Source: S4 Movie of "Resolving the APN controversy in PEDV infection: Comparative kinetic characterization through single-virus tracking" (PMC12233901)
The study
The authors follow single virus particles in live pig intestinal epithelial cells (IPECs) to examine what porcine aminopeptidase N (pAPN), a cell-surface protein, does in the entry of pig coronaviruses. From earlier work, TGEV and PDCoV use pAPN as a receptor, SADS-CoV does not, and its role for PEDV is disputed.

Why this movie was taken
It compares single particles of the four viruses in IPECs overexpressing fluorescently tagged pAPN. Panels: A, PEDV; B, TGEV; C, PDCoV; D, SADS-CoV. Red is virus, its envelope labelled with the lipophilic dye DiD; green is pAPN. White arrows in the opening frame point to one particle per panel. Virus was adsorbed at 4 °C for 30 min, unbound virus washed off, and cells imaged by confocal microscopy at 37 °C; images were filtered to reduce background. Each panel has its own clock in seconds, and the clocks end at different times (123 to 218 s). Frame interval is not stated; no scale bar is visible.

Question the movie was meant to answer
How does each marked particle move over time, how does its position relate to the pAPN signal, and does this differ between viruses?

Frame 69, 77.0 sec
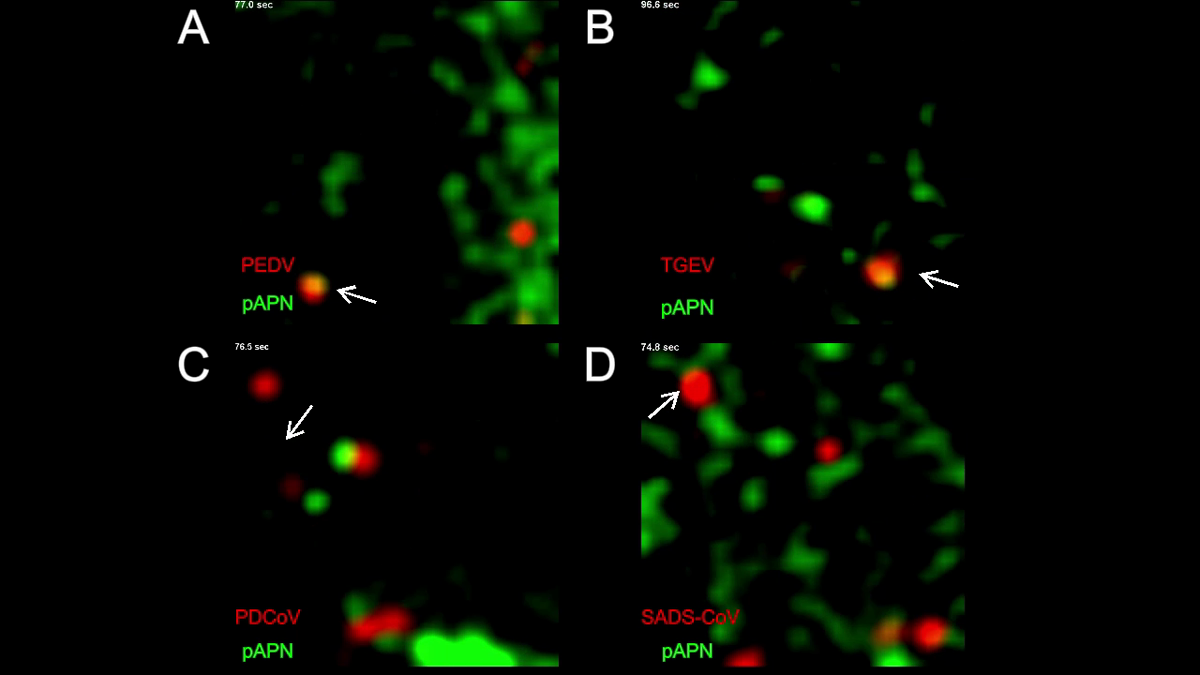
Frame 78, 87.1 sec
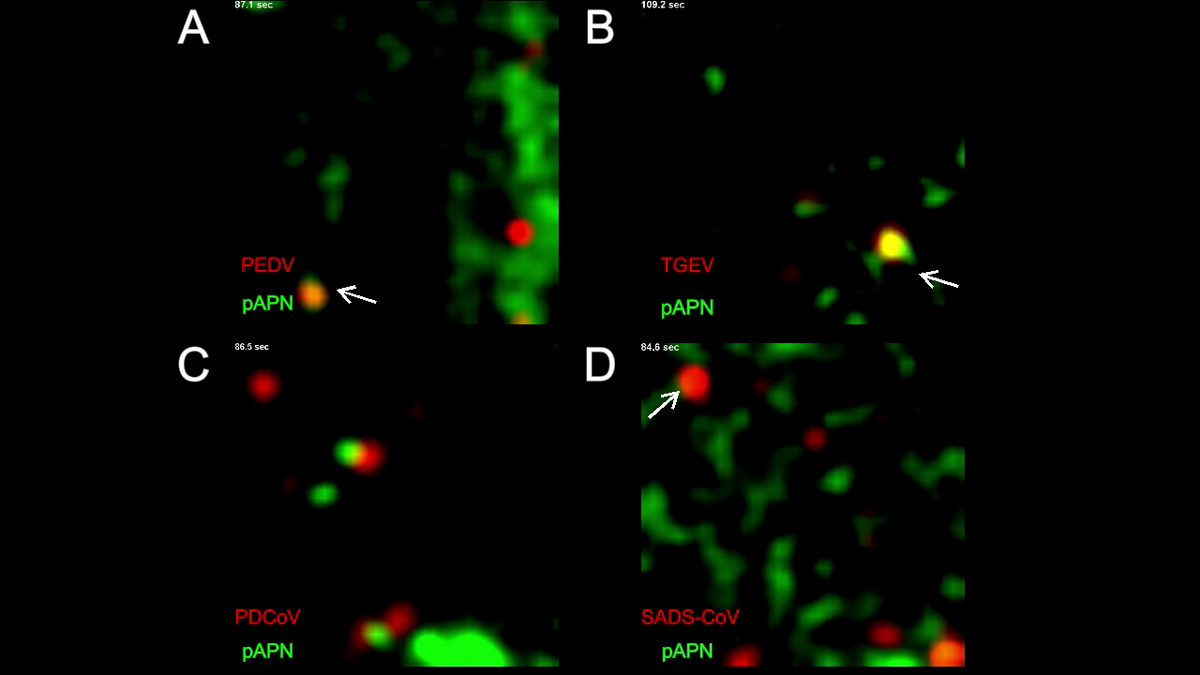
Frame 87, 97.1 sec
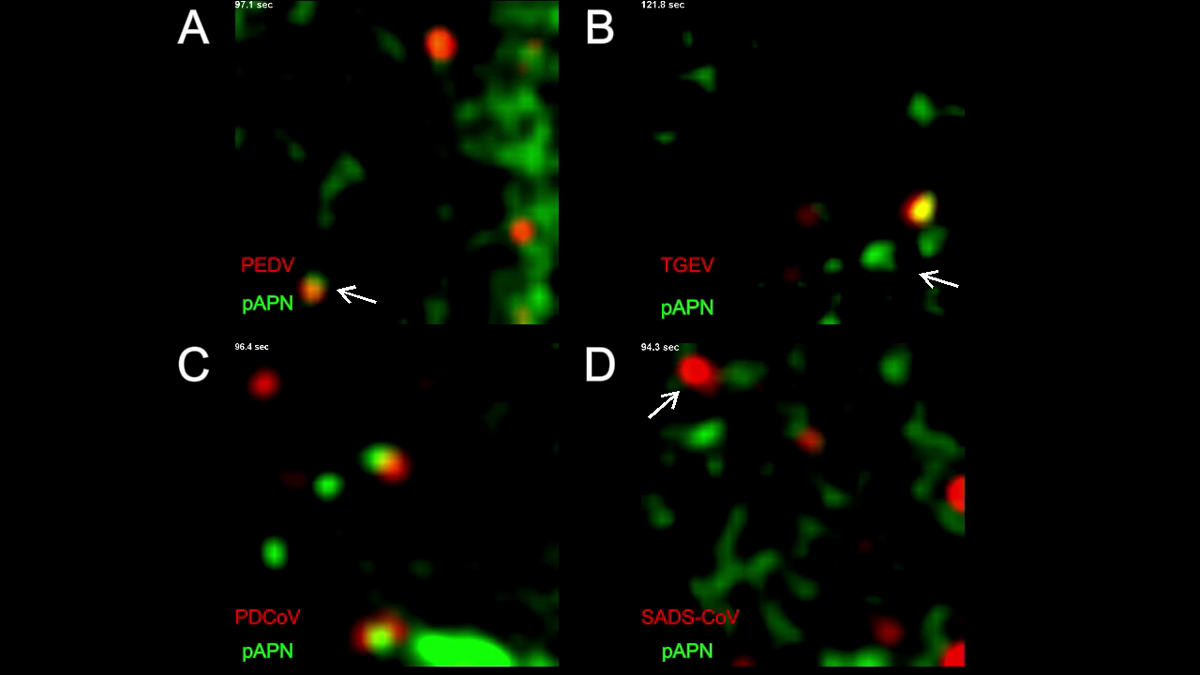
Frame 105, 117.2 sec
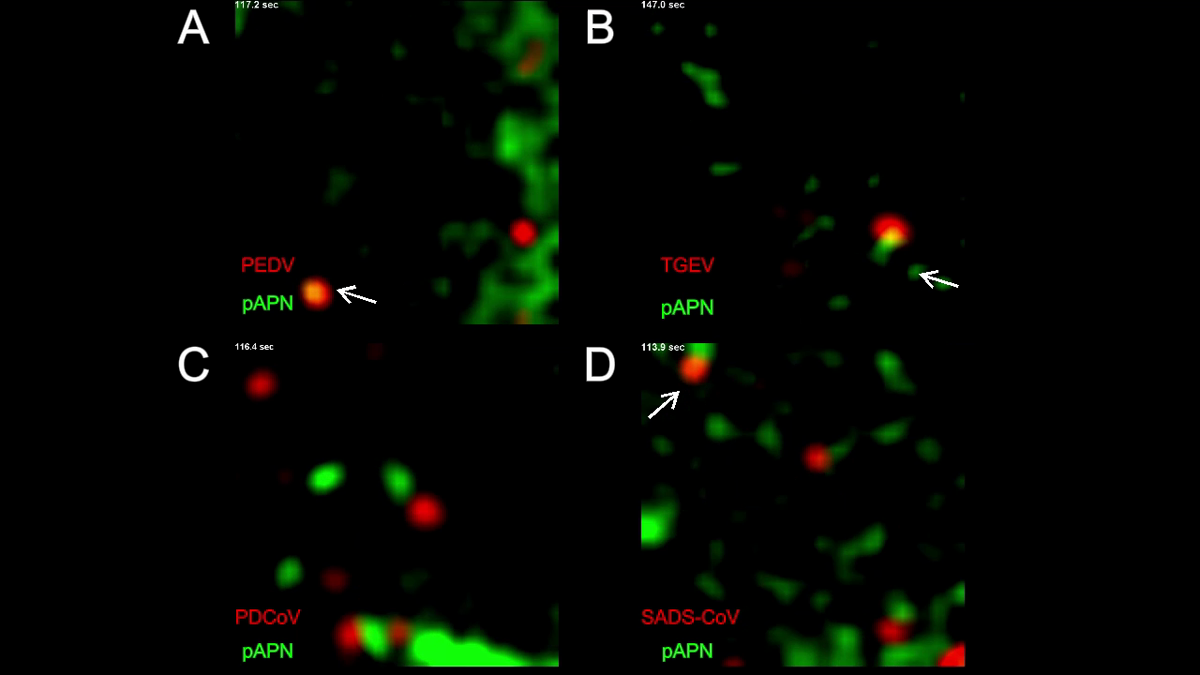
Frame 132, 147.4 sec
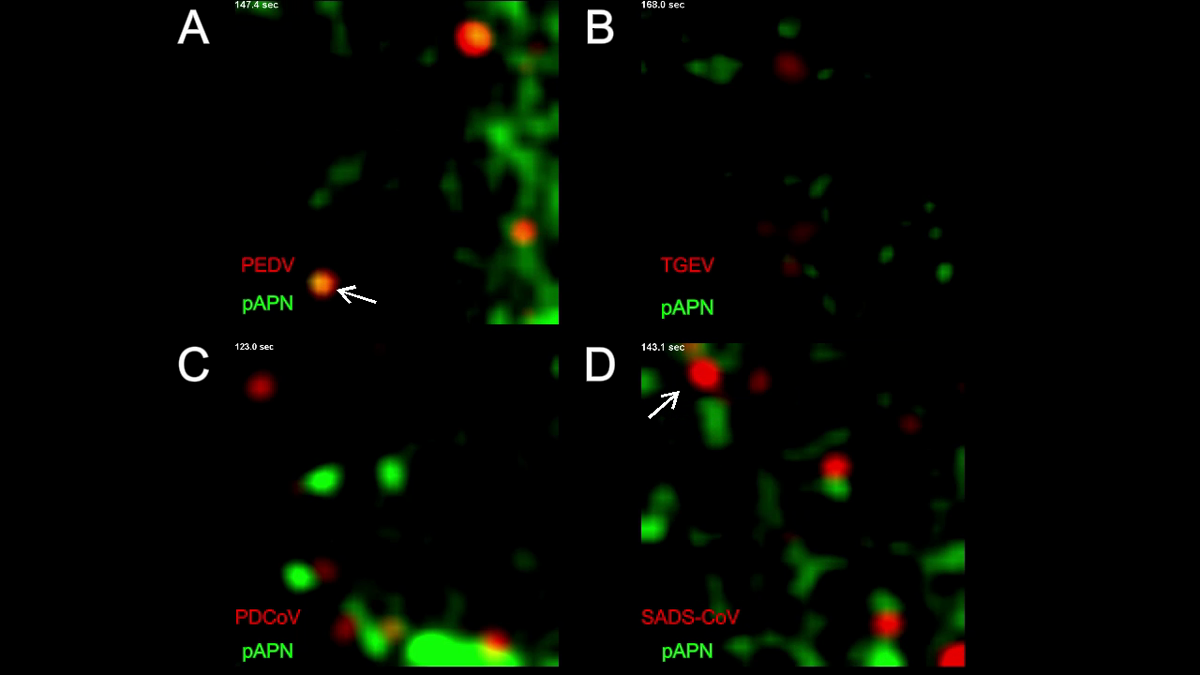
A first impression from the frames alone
Losing pAPN coincides with faster, straighter movement in both known receptor users. Seen: PDCoV moves back and forth or drifts slowly while its pAPN spot is attached. The spot then stays behind and the virus reaches the pAPN-rich edge in two large steps. TGEV wanders locally with pAPN for most of its record, then speeds up along a nearly straight path as pAPN drops to an edge contact and disappears while DiD is still bright. Inference: pAPN or the membrane it sits in may restrain the virion, and release may be a step that licenses transport. The reverse order is also possible: a motor may pull the virus off a weak tether. This is only one particle per virus, and pAPN could also be lost to focus or frame-to-frame fluctuation.

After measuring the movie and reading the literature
Two viruses run straight after losing pAPN
In this movie one TGEV and one PDCoV particle make their longest straight runs as they part from the receptor pAPN, but of five pAPN-associated particles measured only three ran bare, so the movies do not show that losing the receptor releases the virus.

The decisive tests of the first reader's idea cannot be run here: aligning many tracks to pAPN loss, sub-second two-colour imaging, an endosome marker and cytoskeletal drugs. What can be checked is whether the pattern is there and whether pAPN-positive particles also run fast.

The pattern is there. The marked TGEV and PDCoV particles (2 of 2) make their largest, straightest displacements at the end of their records, as they part from pAPN. Each time point is repeated three times in the file, so the cited frames hold about six observations. TGEV moves a median 7.3 px per 4.2 s, then 26, 64, 51 and 49 px along a nearly straight line. Green still covers it at the first of these, is a thin tail at the second and gone by the third. DiD fades to one third. PDCoV moves a median 10 px per 3.3 s beside its pAPN spot, then 22, 73 and 80 px while the spot stays put.

The meaning is not established. Of five pAPN-associated particles I could measure, three ran bare (these two and S2B TGEV) and two ran with pAPN present or returning (S4A PEDV, S2A TGEV). The PDCoV particle also took 41-50 px steps with pAPN alongside, and TGEV took 28-34 px steps with pAPN. SADS-CoV shows the same slow-then-fast switch; it is an imperfect control, since pAPN overlapped it just before its run and then fell. Low central green in TGEV at 134-147 s came before its run without immediate speed-up, which can be read either way. A motor pulling the virus off a neighbouring pAPN structure would look the same at this sampling. S5B and S5C could not be tracked.

The source paper plots these events. Fig 5F-J and S6 Fig show these two particles with pAPN intensity and velocity on one graph, and the text describes a restricted binding stage and a directed moving stage, including for SADS-CoV without pAPN. By eye, the pAPN fall precedes the velocity peak in three of six published traces and comes with or after the rise in three. The text read does not comment on pAPN being left behind. The nearest paper I opened reports PEDV accelerating shortly after its clathrin signal disappears, so partner loss followed by directed motion is a known pattern.

Seen: timing and, in PDCoV, physical separation. Untested: cause, internalization and how common this is. My reading is ordinary two-stage uptake, with pAPN loss as an occasional companion.

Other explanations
1. Release licenses transport (about 12%). For: the largest steps follow separation in S4B, S4C and S2B; 3 of 6 published traces show loss first; low central green in TGEV at 134-147 s precedes its run and could be an early loss. Against: fast steps with pAPN attached in S4C, runs with pAPN in S4A and S2A, and a SADS-CoV run with no lasting pAPN partner.

2. Motor or flow pulls the virus off a weakly attached neighbouring pAPN structure (about 13% as main cause; compatible with the best explanation). For: the PDCoV pAPN spot sits beside the virus, mostly 10-17 px off, and a 22 px step happens while they still touch. Against: order not resolvable at 3.3-4.2 s.

3. Focus, dimming or channel lag (about 5% as the whole explanation). For: DiD falls to one third in TGEV, and red dims in PEDV. Against: PDCoV DiD stays bright and its pAPN spot remains visible elsewhere; TGEV green is near zero while DiD is still 216.

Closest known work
Nearest opened: PMC8092227. DiD-PEDV tracking with the same two stages; particles enter 'shortly after the Cla-EGFP fluorescence signal disappeared', with accelerated speed and directed movement, while Cav1 does not fall. Same: partner loss followed by acceleration. Different: partner is clathrin coat, virus is PEDV. What is left as new is only that the partner is a receptor and that it is seen left behind, in single particles.

PMC12233901 (opened, source): same particles and plots; loss of pAPN not discussed as a step.

Snippet only, not opened: PMC9412521 (heparan sulfate restricts HSV-1 mobility; no receptor loss during entry); PMC2777510 (review of confined and directed virus motion on membranes); PMC2592694 (dengue diffuses before clathrin capture; no receptor partner).

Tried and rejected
Automatic nearest-peak tracking of PDCoV jumped to the stationary neighbouring virus at about 70 s and was redone with hand-set seeds for frames 56-80 and the last two points. S2B used hand-set seeds for its run. Automatic tracking of S5B and S5C broke down, so they are not counted. In S2B the Cav1 channel overlaps red and green, so values at the cluster are unreliable; only absence during the run is used. A fixed chromatic offset was rejected for PDCoV because the offset rotates and then grows to 73 px. SADS-CoV as a strictly pAPN-free control was dropped after noting its green overlap of 45-119 just before its run. Pixels were not converted to micrometres, as the movie has no scale bar.

